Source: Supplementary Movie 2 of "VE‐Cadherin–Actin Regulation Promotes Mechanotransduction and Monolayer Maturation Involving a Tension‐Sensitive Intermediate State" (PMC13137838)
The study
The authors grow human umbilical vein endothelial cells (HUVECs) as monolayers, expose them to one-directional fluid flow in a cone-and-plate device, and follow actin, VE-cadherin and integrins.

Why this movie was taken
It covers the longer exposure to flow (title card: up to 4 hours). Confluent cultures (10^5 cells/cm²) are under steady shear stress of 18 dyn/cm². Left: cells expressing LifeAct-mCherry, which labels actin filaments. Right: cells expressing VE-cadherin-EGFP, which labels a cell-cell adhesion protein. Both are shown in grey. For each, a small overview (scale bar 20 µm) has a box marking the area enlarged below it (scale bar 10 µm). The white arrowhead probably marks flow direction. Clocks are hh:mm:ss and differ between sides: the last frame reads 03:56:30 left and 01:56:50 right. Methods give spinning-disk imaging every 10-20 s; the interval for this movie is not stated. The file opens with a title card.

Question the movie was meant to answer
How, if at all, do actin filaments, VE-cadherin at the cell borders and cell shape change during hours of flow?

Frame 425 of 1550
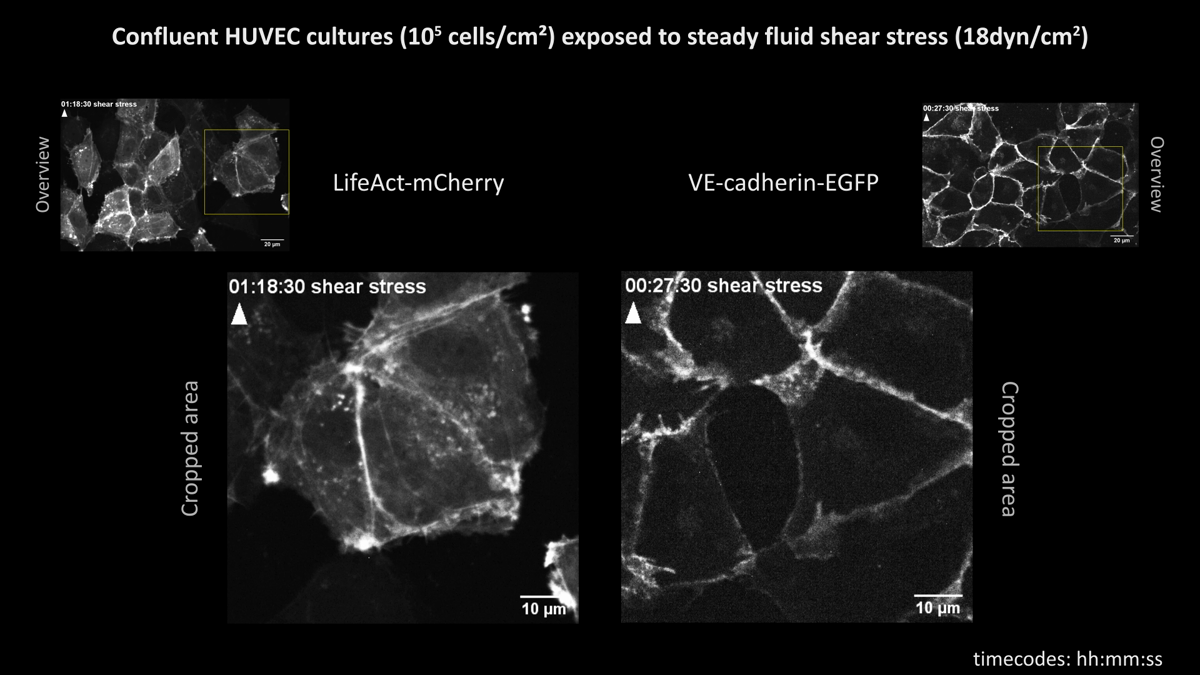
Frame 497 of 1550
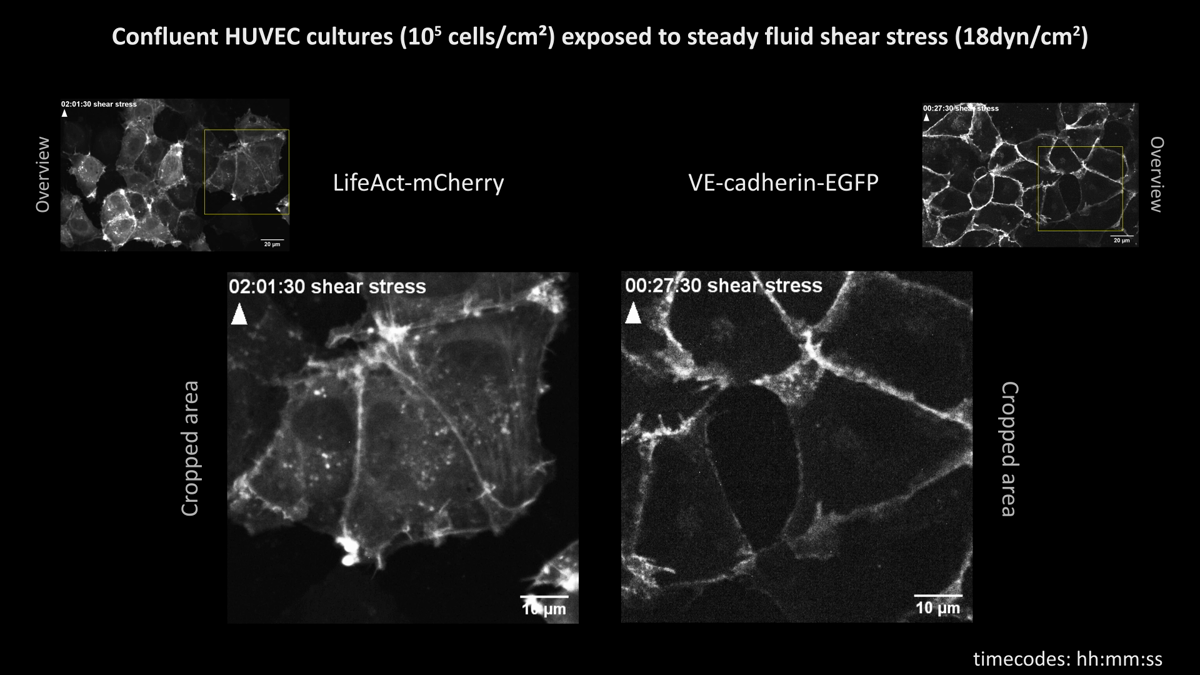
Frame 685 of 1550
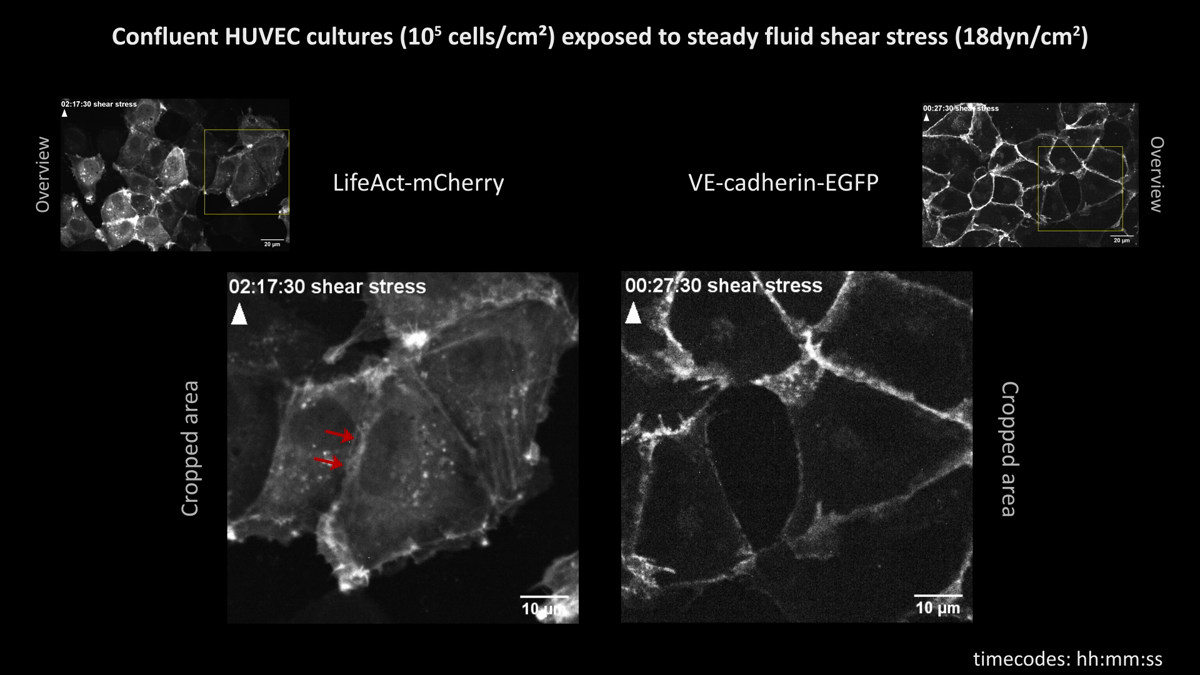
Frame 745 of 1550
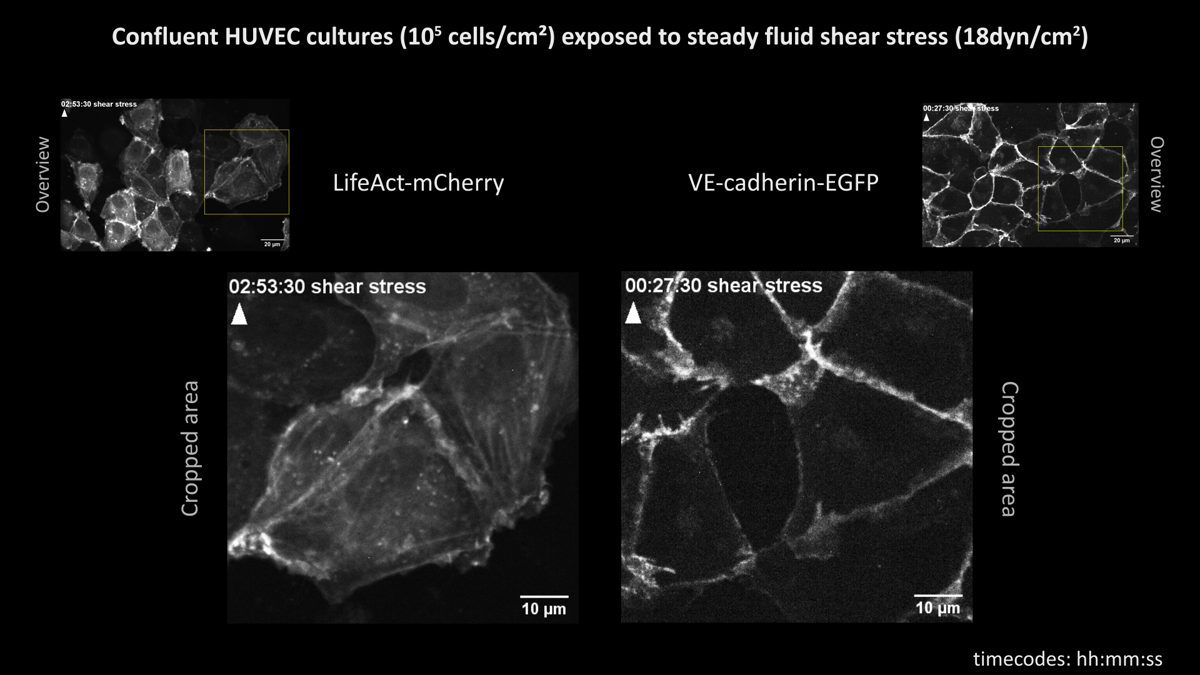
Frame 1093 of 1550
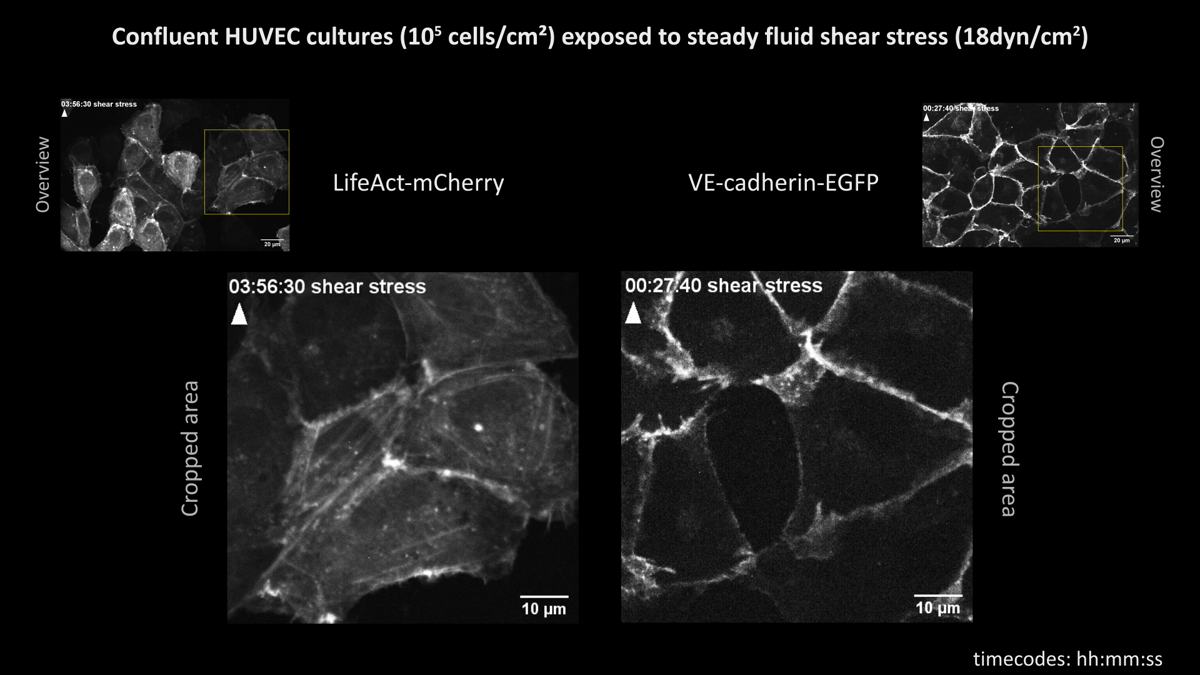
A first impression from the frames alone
Vertices open into weakly labelled spaces in both cultures, a possible gap-assisted neighbour exchange. Seen: in the LifeAct culture the upper vertex comes apart after 02:17. A dark space spanned by strands persists at 03:11, and by about 03:36 the flanking and far cells share a border where it had been. In the separate VE-cadherin culture the upper vertex also splits, first bridged by thin strands. Inference: neighbours may exchange by opening a vertex and spreading into it, instead of shrinking one border to a point. This would make vertices the weak, remodelling sites of the sheet. Unlabelled neighbours could also fill either space.

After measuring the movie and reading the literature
Corner "openings" look like dim cells, not holes
At two corners in two cell sheets under flow, cell contacts shift around a dark space, but the brightness of that space is closer to a weakly labelled cell than to a hole, so the movie does not show that cells open the sheet in order to swap neighbours.

No membrane dye or tracer exists in these files, so whether a space is a void cannot be settled directly. What can be tested is whether its brightness is that of a hole or of a dim cell.

The first reader saw vertices in two HUVEC cultures come apart into weakly labelled spaces and proposed that cells exchange neighbours by opening a vertex. A weakly labelled space is there at 2 of 2 sites. A new border follows at 1 of 2. A complete exchange, with lost and gained contacts both resolved, is shown at 0 of 2.

VE-cadherin culture: one cell is already dark before flow. As the bright vertex splits, the zone between its ends reads 30-36, like the upper cell (27-38) and above the dark cell (19-21), in 6 of 6 frames from 1390. So the later space is occupied. The upper cell's lower edge already lay beside the dark cell before the split, so this may be an old contact widening. Strand-bridged pockets of 1-2 µm at 1258-1276 are at or slightly below the dark cell and remain undecided.

LifeAct culture: a slit exists before 02:17; the space peaks near 90-105 µm² at about 03:03 and is filled from about 03:20; the flanking cells then share a border of about 18 µm, by eye. The core of the large space reads 20-22, against 10.5-11 for unlabelled surroundings and 10.3-11.8 predicted from glare; four times the predicted excess reaches at most 14.2. At 703-715 the space nearly matches the edge of the faint neighbour across a strand, in 5 of 5 frames. Against this reading, the early slit falls to 14-16, the space stays darker than the faint cell's body, and the split glare fit under-predicts near-edge light by about one grey level. I infer thin cytoplasm of a low expresser (about 0.65), with a real gap possible (about 0.3).

The other two movies show no comparable event by eye, but neither is a strong test. In the paper, Figure 4b at 166 min shows this space with JAIL marked beside it and no comment; Figures 2 and 3 show fixed cells with plaques. Vertex-preferring gaps in HUVEC sheets (PMC6497229) and lamellipodial resealing (PMC12454053, PMC7815704) are published, as is rearrangement by overlapping protrusions with junctions kept (PMC6119192).

The openings are best read as uneven labelling over ordinary contact rearrangement, at these two sites only. Cause and mechanism are untested.

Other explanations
1. A real gap at the LifeAct site, later covered by spreading lamellipodia (gap/JAIL cycle). Probability about 0.3. For: enclosed, strand-bridged, darker than the faint cell's body, early slit 14-16. Against: 20-22 where glare predicts 10.3-11.8. 
2. Real micro-gaps with retraction fibres at the VE-cadherin site at 1258-1276. Probability about 0.3, for pockets of 1-2 µm only. For: minima at or slightly below the dark cell. Against: the dark cell reaching under the strands would look the same. 
3. Gap-assisted neighbour exchange at both sites. Probability about 0.05. 0 of 2 sites has a shown void and 0 of 2 a fully resolved exchange. 
4. Focus change, drift or splice. Probability below 0.05: the spaces change continuously over many sampled frames while neighbours stay sharp. The clock is held at 589-685 and 775-838, but the slit exists before the first hold and the space is open on both sides of the second.

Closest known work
Nearest: PMC6497229 (opened by passages). HUVEC with VE-cadherin-GFP plus a model: gaps open spontaneously and preferentially at vertices; frequency and lifetime measured, CD31 controls confirm real gaps. Same: vertices as weak sites in a HUVEC sheet. Differs: on glass; no flow or neighbour exchange in the passages read. What would be left as new is only a link between such a gap and neighbour exchange under flow, which this movie does not show.
PMC12454053 (opened by passages; overlapping authors): gap/JAIL cycles after TNF-α. Same: gap opens, lamellipodium reseals. Differs: TNF-α, not flow.
PMC7815704 (opened by passages): review; JAIL close spontaneous gaps and let individual cells migrate within a monolayer with integrity kept, including shear adaptation.
PMC6119192 (opened by passages): endothelial rearrangement in zebrafish by overlapping junction-based lamellipodia with junction integrity kept; differs by needing no gap.
PMC11500814 (not opened, opening text only): neighbour exchange via fourfold vertices and rosettes in a vertex model.

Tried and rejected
My first crops cut off the top 60 px of both panels and placed background boxes off the image; whole panels were re-measured from a check and a check background values are not used. Fixed-threshold area after frame 841 includes dim cell bodies, so closure is taken from local intensity and pictures. The automatic border-arc length depends on its threshold and is given as a range. The pocket test at 1258-1276 did not separate void from dark cell. My earlier statement that both sites show a neighbour exchange was narrowed after a check: no lost contact is resolved at the VE-cadherin site. The novel-case probability was raised from 0.1 to 0.2 to agree with rival 1.

